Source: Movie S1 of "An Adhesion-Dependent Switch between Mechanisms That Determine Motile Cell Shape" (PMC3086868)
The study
The authors plate epithelial keratocytes, cultured from the scales of the Central American cichlid Hypsophrys nicaraguensis, on glass of different adhesiveness, and ask how cell-substrate adhesion strength and myosin contraction bear on cell shape and movement. Adhesiveness is set by the density of RGD peptide, which integrins bind, on a PLL-PEG polymer coating that otherwise blocks non-specific protein adsorption.

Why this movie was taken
It is part of the basic description of single cells on low, intermediate and high adhesion surfaces. This is the intermediate condition, 4 µg/ml PLL-PEG-RGD (low is 0.8 and high is 500 µg/ml). No drug treatment is mentioned. One panel, greyscale, apparently phase contrast of a live cell, with no fluorescent marker. Playback is 30× real time. The methods give 5 s between frames for edge-dynamics films, but the interval is not stated for this file. No clock or scale bar is visible in the frames supplied.

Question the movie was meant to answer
What shape does a keratocyte have on this surface, and how do its outline and position behave over time?

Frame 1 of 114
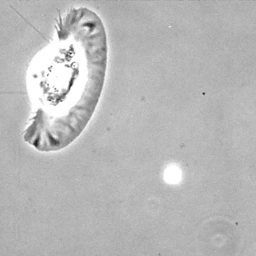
This single keratocyte is already polarized and built for crawling: one broad, thin lamellipodium wraps the front and both sides of a thick, rounded cell body that holds the nucleus and granular organelles and throws a strong phase halo. In keratocytes generally, actin filaments polymerize against the front membrane and push it outward, while membrane tension limits the spread and couples the front to the rear. Integrins grip the substrate, here RGD peptide at intermediate density, so polymerization becomes forward travel. Myosin II contracts the actin network toward the rear, helping disassemble it and pull adhesions free at the sides and back. The experiment asks what shape and movement result when grip is neither weak nor strong.

The leading edge is a smooth, continuous convex arc, suggesting that protrusion is evenly coordinated along it. The two rear corners are frayed into short spikes, probably retraction fibres where membrane is peeling off adhesions, and long thin strands trail behind the cell body, suggesting it has already moved away from those attachments. Dark folds radiate through the lamellipodium, mostly toward the flanks, and may be ruffles or thicker actin bundles; phase contrast alone cannot tell. Speed and shape stability cannot be judged from one frame.

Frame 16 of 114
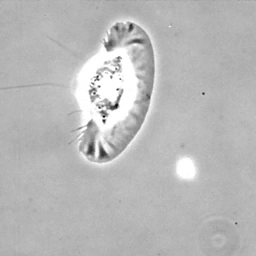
The keratocyte is gliding persistently toward its convex front, with rear retraction closely matching protrusion. Its front and rear have each advanced a little over half the cell's front-to-back length, slightly slowly at first and then at a nearly even pace. This probably means that actin assembly at the front balances disassembly and adhesion release behind, with this grip strong enough for traction yet weak enough to let go.

Its span is less steady than its travel. By frame 12 the cell has narrowed by about 7%, as one wing squares off, gathers a dark fold and peels into a comb of spikes; by frame 16 that wing has rounded again and roughly half the loss is regained. Adhesions along that side probably yielded together under contraction before protrusion spread the wing again. Dark folds near both flanks repeatedly rearranged, favouring transient ruffles over fixed bundles.

Fresh spikes at the rear corners and a lengthened, bent strand still tethered behind support the retraction-fibre reading. The organelles shifted around the nucleus and the cell body became pointed toward one flank, perhaps squeezed by myosin-driven contraction between the lamellipodium's wings, though body rotation could contribute.

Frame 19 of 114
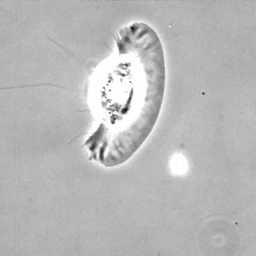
The keratocyte keeps gliding at a nearly even pace, its front and rear advancing by almost the same amount while its span rises by a further 1-3%, continuing the recovery of the wing that had drawn in. A small dark patch just behind the leading edge stays almost fixed over the glass as the edge moves ahead, then fades; a fold near one flank behaves similarly. This fits other keratocyte work, where actin assembled at the front stays nearly still while the cell treadmills over it, although phase contrast does not show actin itself.

Release is less even: one rear corner moves up readily, while the other lags and becomes notched and ragged, probably because its adhesions are giving way piecemeal under contraction. It leaves thin strands behind, and the long bent strand has not shifted, so it remains anchored to the glass. The cell body's pointed end has blunted, making that squeeze temporary.

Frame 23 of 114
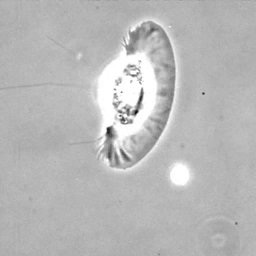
The lagging rear corner lets go and catches up, so the keratocyte restores its rear outline without slowing at the front. That corner was first drawn into a dark point on a thin strand. The strand's far end stayed fixed on the glass as the strand swung and lengthened, so it acts as a tether still bearing load. The point then collapsed into a fan of fine spikes, and the opposite corner frayed similarly. Probably adhesions fail one after another under contraction and membrane tension, each leaving a retraction fibre; two shorter strands have disappeared, perhaps by detaching or being reeled in.

Front and rear again advance equally, by about an eighth of the cell's front-to-back length, and span gains about another 2%, so the width lost when one wing drew in is now fully regained; one apparent pause is just a repeated frame. A dark streak that appeared at mid-front stayed nearly still over the glass as the edge moved on, further supporting treadmilling with little slippage at this adhesion strength.

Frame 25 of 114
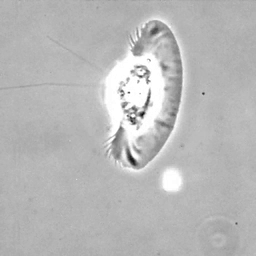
One retraction fibre lets go while others hold, so the keratocyte is still clearing its rear attachments without disturbing its glide. The strand at the formerly lagging corner had been pinned to the glass; now its far end springs toward the cell, the strand shortens to about half and then disappears. The likely cause is that its outermost adhesion failed and the stretched membrane recoiled, supporting reeling-in as one fate of these tethers. The corner's dark point relaxes as this happens, while the long bent strand remains anchored.

Front and rear each advance by about a tenth of the cell's length, and span barely changes. The mid-front streak lags behind the edge, broadly as treadmilling predicts, but a dark fold at the released flank sharpens and travels forward with the cell. This fold is thus probably a buckle or ruffle shaped by contraction, so not every fold marks actin held to the glass.

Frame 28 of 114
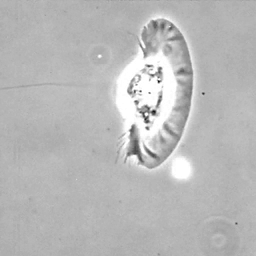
The keratocyte clears a second long retraction fibre and reshapes both rear corners while its glide stays nearly even. The oblique strand behind the body draws its far end toward the cell, shortens and is then gone, so recoil after the outer adhesion fails again looks likely. The long bent strand stays fixed, but it now fades out before reaching the body; it may be lifting out of focus or no longer attached.

At one rear corner, a fan of spikes thins to a dark spike and a faint strand, and the freed wing rounds up with short radial folds. The other corner pulls inward between its remaining spikes, leaving concave arcs that suggest a taut margin held at discrete adhesions. The dark fold there deepens and merges with this margin, moving only about half as far as the cell. The earlier note was thus too simple: this fold does not reliably travel with the cell.

Front and rear both advance about a seventh of the cell's length with span unchanged, so these local releases barely perturb its pace. The cell is, however, turning: its long axis has swung by roughly 5° since frame 23, toward the flank whose wing has rounded up. Uneven release or protrusion between the two wings could steer it this way, but the frames do not show which comes first.

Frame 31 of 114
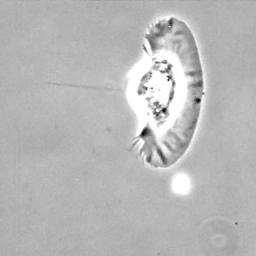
The keratocyte frees the outer part of its longest retraction fibre while its glide continues almost evenly, with front and rear each advancing about an eighth of the cell's length and span unchanged. It also keeps turning, its long axis swinging by another 4-5° toward the same flank. The strand beyond the bend disappears in one step, while the bend stays fixed on the glass; the remainder straightens into a line that can be followed almost to the cell body. The bend was thus probably an adhesion that is now the tether's end, and this weakens the earlier suggestion that the strand had come loose from the body.

One rear corner draws its long dark fold into a compact wedge beside the body and its spikes shorten, as expected if contraction gathers cortex and membrane as adhesions yield. The opposite wing, rounded before, frays into fresh short spikes, so peeling continues at both corners.

Two dark patches newly formed near the front stay almost fixed over the glass as the edge passes ahead, again consistent with treadmilling. The nearby flank fold instead travels forward and turns, more like a buckle.

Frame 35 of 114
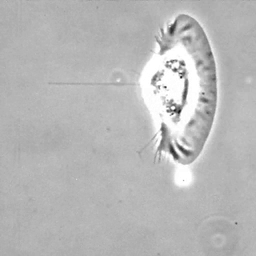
The keratocyte extends its front over the glass while catching up at one ragged rear corner. Front and rear again advance almost equally, by about a sixth of the cell's length, with span unchanged. A tiny speck just ahead of the leading edge stays fixed as the lamellipodium passes across it, giving a reference for the glass.

Against that speck, a nearby dark patch moves forward about half as far as the edge, so the previous note was too quick to read the front patches as stationary, treadmilling actin; this one is probably a ruffle or thickness wave. By contrast, a dark fold on one wing barely moves and ends up at the rear margin.

The opposite wing's rear margin moves up about twice as far as the cell, narrowing into dark folds and fine, anchored fibres, as if adhesions yielded under contraction. The long tether keeps its far end and lengthens right up to the body, so it is still being drawn out.

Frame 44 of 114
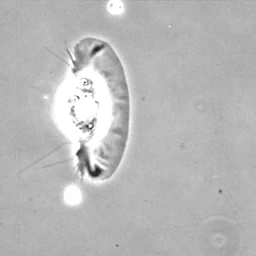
The keratocyte glides on by more than a third of its length before the field is recentred, with front and rear still matched. It narrows by about 3% as its wings round and draw in, a small change that may reflect adhesions yielding at the sides, and its long axis swings by a further 5° or so, continuing its slow turn.

The long tether is lost in a single early step, with no jump in the glide: its whole length is replaced by a dark knob on a short stalk at the rear of the cell body, gone one frame later. Its anchor probably failed and the stretched membrane recoiled into the knob before being taken up.

A dark patch appears at the leading edge, thickens, then stays almost fixed over the glass as the edge moves ahead. It is lost as the cell body closes in. This one behaves as treadmilling predicts, perhaps as a local thickening held by adhesion, so stationary patches coexist with the travelling one noted before.

At both rear corners the spike fans thin to a few long fibres. Two behind one corner lengthen from fixed far ends, and a kinked one finally straightens, as if pulled taut. The folds beside them gather into a thick hook, probably by contraction. Organelles regroup as the cell body rounds.

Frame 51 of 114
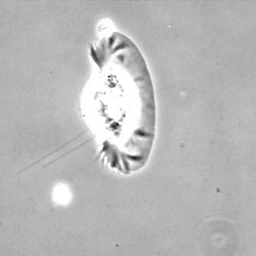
The keratocyte keeps protrusion and retraction in step while its path veers slightly toward one flank. Front and rear again advance by about a third of the cell's length at an even pace, with span unchanged. The opposite flank draws in first and the leading flank pushes out later, as expected if a brief imbalance between the wings steers the cell. A rounded, out-of-focus body comes to overlap that leading wing without stopping it; whether they touch is unclear.

Late on, a dark dot appears at the leading edge and thickens into a streak that stays nearly fixed over the glass as the edge moves ahead, another case of treadmilling with little slippage.

The hook of folds in the trailing wing compacts, then opens into a radial fan, so that gathering was temporary. The two nearby tethers keep their far ends and lengthen. One swings parallel to the other, so its cell-side attachment probably slid along the rear margin toward the body. The other corner sheds its thin fibres.

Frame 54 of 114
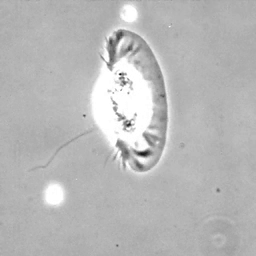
The keratocyte's tethers behind one corner lose tension in a single late step, while its glide continues evenly. The two strands stay straight and keep their far ends, then are replaced by one wavy strand running to the body, its outer tip nearer the cell. Its sharp kink lies where the shorter tether was anchored, so the longer tether probably lost its outer adhesion and recoiled onto the shorter one's remnant. How they joined is unclear.

Front and rear each advance about a seventh of the cell's length, with span unchanged. The wing on the tether side sheds spikes, and its radial fan narrows as the margin rounds, again suggesting that adhesions are yielding to contraction.

The previous note's fixed front streak does not stay a simple treadmilling mark: it widens into an oblique wedge that is at least partly carried forward, as a fold would be.

The rounded body drifts clear of the opposite wing without visibly deforming it, so any contact was weak.

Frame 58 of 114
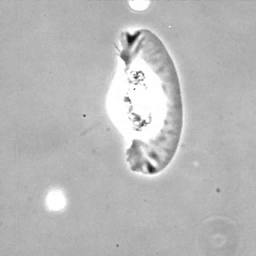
The keratocyte clears most of its last long tether while its glide stays close to even, with front and rear each advancing about a fifth of the cell's length and span unchanged. The strand first loses the part beyond its kink, and the kink holds as its new end while the rest straightens. This supports the kink being the shorter tether's old anchor, still bearing load. That anchor then fails, and the strand shortens toward the body over two frames, leaving a faint stub.

The wing on that side sheds its spikes one after another, leaving a scalloped margin without fibres, probably as its outer adhesions give way. The opposite wing keeps a few spikes but gathers a dark wedge near its tip that travels with the cell, more like a contractile buckle.

The oblique wedge described before now stays nearly fixed over the glass, shrinking as the body approaches, so the same fold can travel at first and then stop. Fine radial ridges spread through the lamellipodium ahead of the body, perhaps compression of its inner network.

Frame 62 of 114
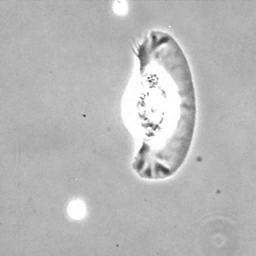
The keratocyte keeps gliding evenly, its front and rear each advancing by nearly a fifth of its length. The rear gains slightly more, in equal steps, and the last faint tether stub disappears at the start of the interval without any jump, so that tether was adding little drag. The cell now swings back toward the formerly tethered flank, reversing its earlier turn: its long axis rotates by about 4° and its path bends by some 20°. The wing on that side briefly frays, then rounds and pushes slightly outward, its inner region creased into a radial fan, probably by contraction once its outer adhesions had yielded. Freer spreading there could be what steers the cell, though the frames show only that the two coincide.

The opposite wing still peels: its spikes multiply and are replaced as the margin moves up, so gripping and release continue there. Its dark wedge breaks up into separate folds, confirming a temporary buckle.

Many inner ridges fade, weakening the idea of lasting compression, while a new streak at mid-front spans from body to edge. It holds its sideways position on the glass and lengthens at the edge as the body covers its rear, as expected if new actin is added in line. Because it runs along the direction of travel, it cannot show whether that actin slips.

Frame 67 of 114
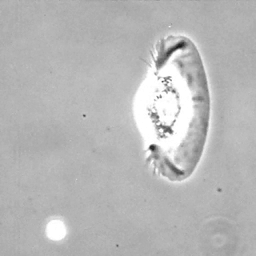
The keratocyte resumes peeling at the formerly tethered wing, so both rear corners now carry spikes while the glide stays even. Its front advances by about a fifth of the cell's length and its rear by about a sixth, with span essentially unchanged. The smooth wing first becomes scalloped, then its margin moves up leaving short spikes, so its earlier rounding was a pause in gripping and peeling rather than a lasting loss of adhesion.

Each wing also gathers its separate folds. In one they merge into a long oblique band; in the other the fan gives way to a dark knot beside the body and a single forward fold. The band and forward fold advance roughly with the cell, probably as buckles compressed by contraction.

The mid-front streak fades as a parallel neighbour strengthens, so it was short-lived. The neighbour's front end then holds still over the glass as the edge moves on, as does a nearby patch born at the edge, again fitting treadmilling with little slippage.

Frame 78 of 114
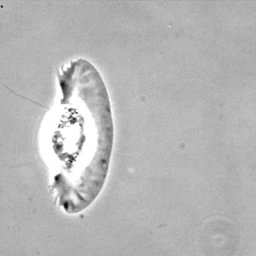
The keratocyte spreads slightly sideways while gliding straight on, mostly midway through the interval. Both wings push outward, one more than the other, and span rises by about 5%, regaining roughly what it lost earlier. Front and rear each still advance by just over half the cell's length at an even pace, allowing for a recentred field. Span thus drifts within narrow limits, as expected if adhesion and membrane tension set a preferred spread.

Two new retraction fibres form behind the body, one from each rear corner. Their far ends stay fixed on the glass as they lengthen, so tether formation repeats without slowing the cell.

One wing's oblique band splits into a fan, then a dark wedge gathers at its tip. It nearly stops over the glass, then shifts toward the body at the rear margin, probably drawn in by myosin-driven inward flow, known from other keratocyte work. A new front streak thickens into a patch and lags behind the edge, but drifts forward, so it is not purely treadmilling.

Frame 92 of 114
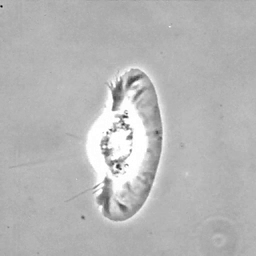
The keratocyte keeps its spread while steering slightly toward one flank. Front and rear each advance about two-thirds of the cell's length, and the leading wing gradually pushes out by as much as the opposite wing draws in, leaving span unchanged. A small imbalance in protrusion or release between the wings probably turns it without altering the overall balance.

Tether turnover continues. One of the two recent fibres vanishes early, with no obvious jump in the glide, while the other lengthens from a fixed far end. A new fibre is drawn from the leading wing's rear corner, and later a short one emerges behind the body, so adhesions still yield one by one.

In the trailing wing, a dark fold holds its forward position on the glass while moving inward, then merges into the wedge beside the body. This strengthens the case for myosin-driven inward flow at the sides. Toward the other wing, a streak formed near the edge barely moves as the edge advances, as treadmilling predicts.

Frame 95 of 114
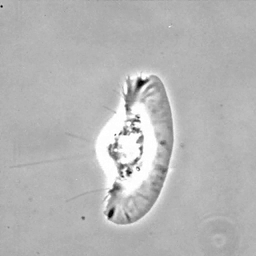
The keratocyte keeps steering toward the same flank, its long axis swinging by another 2° or so. Both wing tips shift that way, the trailing one slightly further, so the cell narrows by no more than about 1%: most of the trailing wing's drawing-in is the whole cell turning rather than shrinkage. Front and rear still advance evenly and nearly together, by about an eighth of the cell's length. In the trailing wing, peeling spreads onto the previously smooth tip: the margin moves in past a fold that darkens into a knot among new spikes, as if contraction gathered the wing while adhesions held at points.

In the leading wing, the dark wedge compacts toward the body, consistent with inward flow. A new dark spot near the rear margin instead darkens almost in place over the glass, perhaps a thickening held by adhesion. The tether there keeps its far end but bends as its cell end slides toward the body, so it may have slackened. Another short fibre emerges behind the trailing side.

A dot born at the leading edge stays fixed as the edge moves ahead, one of the clearer signs of treadmilling with little slippage.

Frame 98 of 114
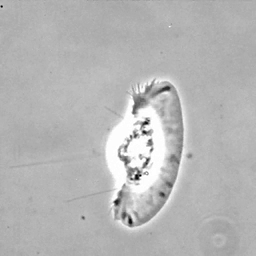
The keratocyte keeps turning toward the same flank, its long axis swinging by about 2° more, and narrows only slightly, by about 1%. Both wing tips again shift that way, the trailing one a little further, so most of its apparent retreat is the turn itself. Front and rear still advance evenly, each by about an eighth of the cell's length.

In the trailing wing, peeling widens into a fan of spikes and the dark knot disperses. A fold just ahead of it darkens into an oblique band that travels forward with the cell, probably a buckle taking up the contraction.

The leading wing's dark spot, earlier read as perhaps adhesion-held, now moves inward along the rear margin toward the body, so that reading weakens and myosin-driven inward flow becomes likelier. Two folds near the tip barely move over the glass.

The bent tether straightens between its fixed far end and the advancing cell, as expected if slack is pulled taut, while one short fibre vanishes without a change in pace. A new dot at the leading edge stays fixed as the edge passes ahead, again fitting treadmilling.

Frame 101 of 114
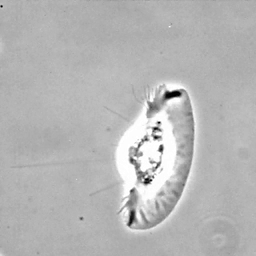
The keratocyte keeps steering toward the same flank, its long axis swinging by about another 2° while its span stays within about 1%. The trailing wing therefore falls back mainly because the cell is turning. Front and rear again advance evenly, each by about an eighth of the cell's length.

The trailing wing's oblique band thickens and darkens steadily, travelling with the cell as the wing tip squares off, which strengthens the buckle reading: a sheet folding up as its wing contracts. Behind it, the margin moves up and spikes lengthen from fixed outer ends into fine fibres.

At the leading wing, the straightened tether loses nearly its outer half in one step, probably by recoil or breakage. Its new end then nearly holds, as if on a second anchor. The rear-margin spot keeps moving toward the body and fades, consistent with inward flow, while a tip fold stays almost fixed over the glass and lengthens.

Short radial streaks multiply in this wing, perhaps from compression; they obscure front patches that had initially stayed still.

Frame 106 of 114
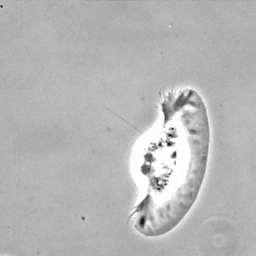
The keratocyte stops narrowing and regains about 2% of its span, while still veering toward the same flank: the leading wing now pushes out further than the trailing wing draws in. Front and rear each advance by just under a fifth of the cell's length at an even pace.

Two tethers are cleared without a jump in the glide. The long one behind the body loses nearly all its length in one step, leaving a stub that then vanishes. The leading wing's shortened tether draws its outer end toward the cell and disappears, supporting failure of a second anchor. The strand behind the trailing side keeps its far end and lengthens.

The trailing wing's dark band travels with the cell, then abruptly opens into paler, branching folds as the tip rounds, so this was another reversible buckle, perhaps relaxed as nearby adhesions yielded. In the leading wing, the folds first fan out, then are reduced to one dark spot.

At the rear of the cell body, a grey mass resolves into two round bodies, possibly vesicles exposed by body rotation, though a focus change is possible.

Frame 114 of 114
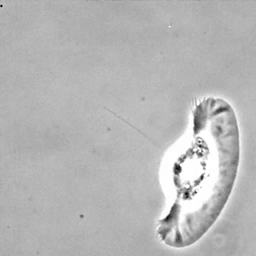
The keratocyte ends the movie still gliding evenly, with front and rear each advancing by just over a third of its length. It also keeps veering: the leading wing pushes out slightly more than the trailing wing draws in, regaining another 1-2% of span. The crescent is thus a maintained balance on this adhesion, fluctuating only narrowly.

In the trailing wing, a dark knot condenses at the tip, then lags well behind the leading edge and disperses into radial folds as the margin moves up past it. A fold ahead of it travels with the cell. The leading wing's dark spot fades, re-forms and fades again, while its long spikes give way to short stubs, as if adhesions yielded in turn.

The remaining tether keeps its far end and lengthens; a short faint strand beside it comes and goes. In the cell body, the two round bodies flatten into the organelle ring around a clear centre, probably the nucleus. The body rolling known from other keratocyte work could explain this, but so could a focus change.

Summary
The keratocyte crawls by a steady balance. Actin assembly probably pushes the broad lamellipodium forward, integrins grip RGD peptide, and myosin contraction with membrane tension helps free the rear; phase contrast shows none of these molecules directly. The cell is already polarized at frame 1 and glides for all 114 frames, six of which are repeats, so about 9 minutes if the interval is 5 s. It advances roughly five of its own front-to-back lengths, front and rear nearly matched.

The rear corners fray into retraction fibres, repeatedly formed, lengthened and released (the longest lost at frame 36, two more by frame 59, two more by frame 106). Span breathes slowly: it falls about 7% by frame 12, is more than regained by frame 26, falls about 7% again by frame 51 and recovers by frame 78. It then holds steady apart from a 2-3% dip around frames 98-101. The cell also turns, its long axis swinging about 20° toward one flank over frames 16-54 and slightly more than that back again by frame 114. Folds in the wings gather and open throughout.

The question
On intermediate adhesion, this keratocyte keeps a smooth-fronted crescent about twice as wide as it is long, with a rounded body at the rear and ragged rear corners. Its outline is stable but not rigid: span stays within about 10% overall while the wings round, square off and fray. Its position advances persistently, at a nearly even pace, with gentle turns one way and then the other.

The movie answers clearly for this one cell; frames 1, 28, 54, 92 and 114 show the retained shape, and the intervals between show the steady advance. In the study's companion movies, the cell at low adhesion is rounder and the cell at high adhesion has a lobed, irregular leading edge, so the smooth crescent fits an intermediate grip, but with one cell per condition. The movie cannot give absolute speed without a scale bar and confirmed interval, nor show alone that adhesion causes this shape.

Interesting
1. Some dark patches stay fixed over the glass as the edge advances (frames 22-28, 38-41, 92-97), while others travel with the cell (frames 98-101) or drift at about half its pace (frames 31-35). Stationary actin and contractile buckles may coexist. The motions are clear; their identity is moderately likely. Actin speckle imaging with interference reflection would test it.

2. Tethers lose length in steps, often pausing at kinks (frames 28-31, 54-58), and the longest collapses into a knob at the rear (frames 35-36), all without a visible change in pace. They may be held by several discrete anchors that bear little of the cell's total load. I am fairly confident of the steps, less so of the load. Integrin or membrane labelling, traction force microscopy and laser cutting of tethers would test this.

3. The cell turns one way and then the other at constant pace. Large folds gather in the outer, trailing wing during both turns (frames 35-46 and 98-105), and the second opens abruptly by frame 106. In modelling work a small asymmetry in myosin can be enough to sustain a turn (PMC5705165), so uneven wing contraction or release could steer this cell. Confidence is low, with two episodes and folds in the inner wing too. Correlating wing folds and extension with turning across many cells, or inhibiting myosin locally, would test it.

